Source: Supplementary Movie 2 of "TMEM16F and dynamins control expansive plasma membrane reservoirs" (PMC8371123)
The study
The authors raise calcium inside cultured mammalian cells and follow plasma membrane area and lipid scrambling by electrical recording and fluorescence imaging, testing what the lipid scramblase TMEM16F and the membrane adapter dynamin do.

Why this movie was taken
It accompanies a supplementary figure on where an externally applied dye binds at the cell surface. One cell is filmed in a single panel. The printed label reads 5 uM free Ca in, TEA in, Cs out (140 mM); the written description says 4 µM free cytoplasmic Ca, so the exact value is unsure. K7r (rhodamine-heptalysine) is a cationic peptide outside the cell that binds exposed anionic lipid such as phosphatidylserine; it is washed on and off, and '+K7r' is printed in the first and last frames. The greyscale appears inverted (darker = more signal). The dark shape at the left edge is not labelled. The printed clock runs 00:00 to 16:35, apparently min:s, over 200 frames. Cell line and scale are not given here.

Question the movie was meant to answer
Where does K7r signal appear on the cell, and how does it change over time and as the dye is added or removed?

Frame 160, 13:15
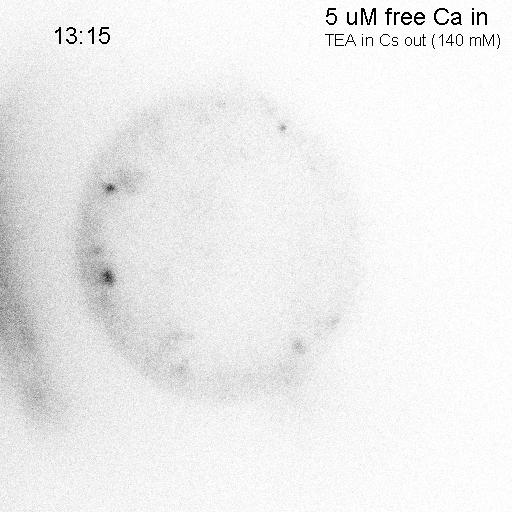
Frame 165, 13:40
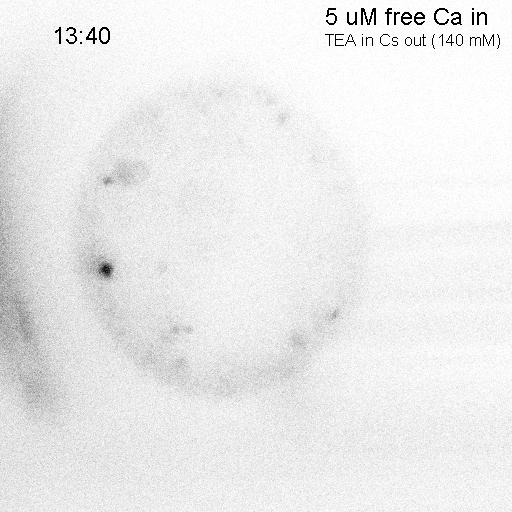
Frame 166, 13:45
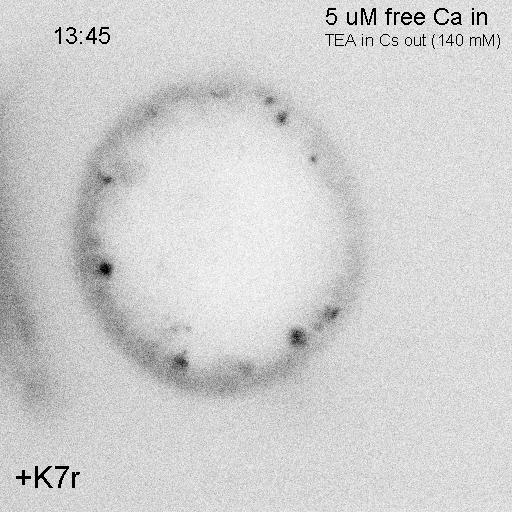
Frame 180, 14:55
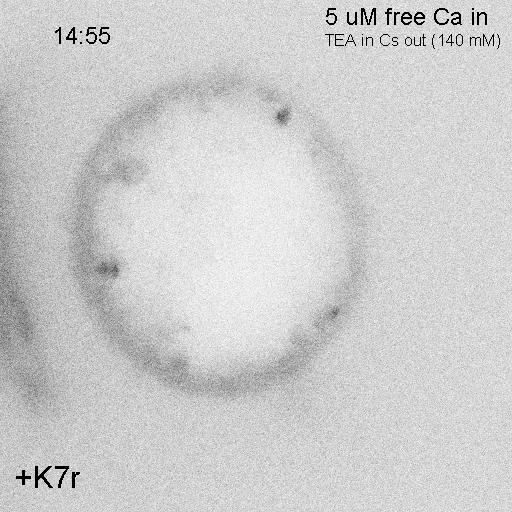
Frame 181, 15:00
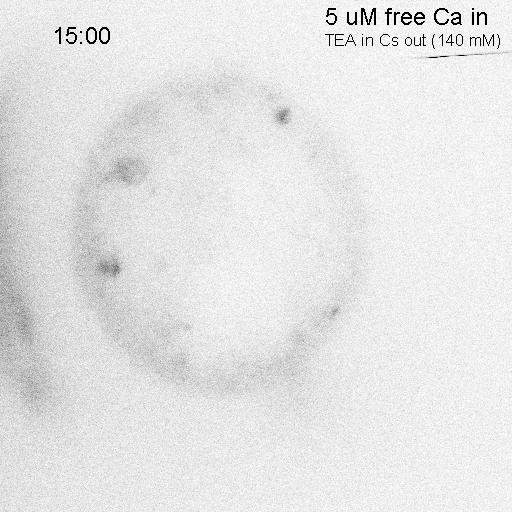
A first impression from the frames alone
Sites lose or gain K7r one after another while dye stays present. The frames show the largest spot refilled at 13:45 but almost gone by 13:55. The upper near-side spot flares and fades by 14:10, the mid near-side spot reaches display saturation at about 14:10 and then dims, and one inner point peaks at about 14:30-14:40. Free dye does not fall, so washout cannot explain the losses. Sealing alone should trap dye rather than dim it. My inference is that individual membrane pockets open, fill, and then flatten, close after expelling content, or lose concentrated anionic lipid sideways, each on its own schedule. If so, the movie captures the cycle of single reserve compartments, which a whole-cell capacitance trace would average out. Small focus changes, bleaching or self-quenching remain alternatives.

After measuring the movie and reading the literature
Dye spots fade together while dye stays on
In one calcium-loaded cell, 11 of 13 dye spots at the surface lost at least half their contrast within 75 seconds although dye was still present; most fell together at the start and only a few near the pipette or deep in the cell kept separate timing, so independently cycling pockets are not shown.

The mechanism cannot be tested here: there is no z-stack, capacitance trace, fluid marker or solution log for this cell. What follows is one cell in one plane.

When a cell with raised calcium scrambles its membrane lipids, the cationic dye K7r collects in spots just inside the rim. The first reader saw spots brighten or fade at 13:45-14:55 with dye present, and read this as single pockets each running its own cycle.

The fading is real. Bath dye stays at 37-45 grey levels, yet 11 of 13 spots lose at least half their contrast and do not regain it within the period. The largest falls from 78 to 13 in ten seconds, against 3-4 in blank areas.

The order is mostly not as described. Eight of 13 spots peak in one frame, the first with full dye, and seven of those are below half by three frames later. Near-side and deep spots have separate timing, and the near side also receives dye separately (frame 159).

Under the same rule, 0 of 17 and 0 of 24 spots fade in the two other late dye periods, and the rim, which climbs in those periods, stalls in this one. I infer a shared change in binding or access. Four results weaken this: without frame 166 only 5 of 9 spots fade; position and depth do not predict timing; a neighbour of the largest spot persists; and 3 of 4 earlier spots faded singly, one with a dimmer bath. I therefore do not claim that a bright bath is the cause.

A small shift and apparent widening accompany the event, but larger shifts elsewhere cost no spots. Bleaching and quenching fit poorly. Trypan Blue, insensitive to lipid charge, shows 2 of 46 sustained losses and then none of 45, 40 and 35 in another cell. That leans towards loss of binding lipid rather than of pockets, though stimulus and duration differ.

The source anticipates the phenomenon. A referee asked about K7r puncta that come and go at 6-9 min, and the authors answered that pockets stay exposed while anionic lipid spreads sideways; the movie description agrees. Supplementary Fig 5 shows two stills only. Closure that traps dye is shown separately, with trehalose.

Seen: local fading in steady dye, largely synchronous. Untested: its cause, and whether any pocket opened or closed. What remains new is a count and timing for a later period; individual cycling stays possible for about four lagging spots.

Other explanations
1. Independent pockets that open, fill, then close or flatten (first reader). For: inner right rises over about 10 frames and collapses in about 3; mid near turns from compact to two-lobed; 3 early spots fade singly. Against: 8 of 13 peak together; 0 of 17 and 0 of 24 in other periods. As the main account 0.18.

2. Lateral dispersal of anionic lipid (the authors' account of min 6-9). For: needs no closure; Trypan Blue, insensitive to lipid charge, shows almost no loss. Against or unresolved: integrated excess at the largest spot falls in parallel at radii 6, 12 and 20 px (4.9/15.8/24.1 to 1.4/3.8/4.5), so no halo is seen; 5 s frames could miss it. 0.4.

3. Focus or stage shift. For: sites move about 3-4 px at 166-168 and fitted rim radius rises about 3.5 px. Against: moves up to about 7 px in frames 130-143 cost no spots; a neighbour stays bright; rim flank is not broadened. Contributory 0.2, sole cause 0.1.

4. Slight swelling. For: rim peak radius 138.9 to 142-144 px, back to 139.7 at 181. Against: rim fit is brightness-biased, spot-to-spot distance changes only 1-2%, no osmotic step described. 0.1.

5. Photobleaching: same sites grow over 85 s in frames 124-141; losses take 5-10 s. Below 0.05, assuming constant laser power, which is not documented.

6. Self-quenching: no rebound when dye drops at 181-182. Below 0.05.

7. Display saturation: affects mostly mid near and slightly two other sites; cannot create falls to 13.

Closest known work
PMC8371123 (source, opened): same movie; reports K7r puncta fading in dye at min 6-9 and explains it by lateral lipid spread. Left as new: only a count and timing for a later period.

PMC6345885 (Bricogne 2019, opened by passages): K7r and capacitance rise and fall in parallel in Jurkat cells; TEA cuts expansion by about 75%. Same probe and pathway; the passages read give no single-spot kinetics and favour shedding for the decline.

PMC10761761 (review, opened by passages): single omega-shaped profiles in secretory cells stay, shrink, enlarge or close. Same general kind of behaviour; different cells, membrane source and probes.

PMC5552771 (caveolae flattening under hypotonic tension): listing only, not opened.

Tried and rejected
- Wave across the cell or by depth: no correlation.
- Loss of free dye: bath 37-45 throughout.
- Self-quenching: no rebound at 181-182.
- Bleaching: same sites grow for 85 s earlier.
- Detector gain step: bath noise variance/mean rises smoothly with signal, 2.4 at 25 and 2.9 at 42.
- Pure image shift: larger shifts without loss.
- Halo of spreading lipid: not seen at 12 or 20 px; frames too slow.
- Bright bath as a necessary condition: not upheld; an early spot faded at about 28-32.
- 9 of 10 early losses: withdrawn, 3 of 4 under a uniform threshold.
- Spot-width fits as a focus test: unstable, not used.

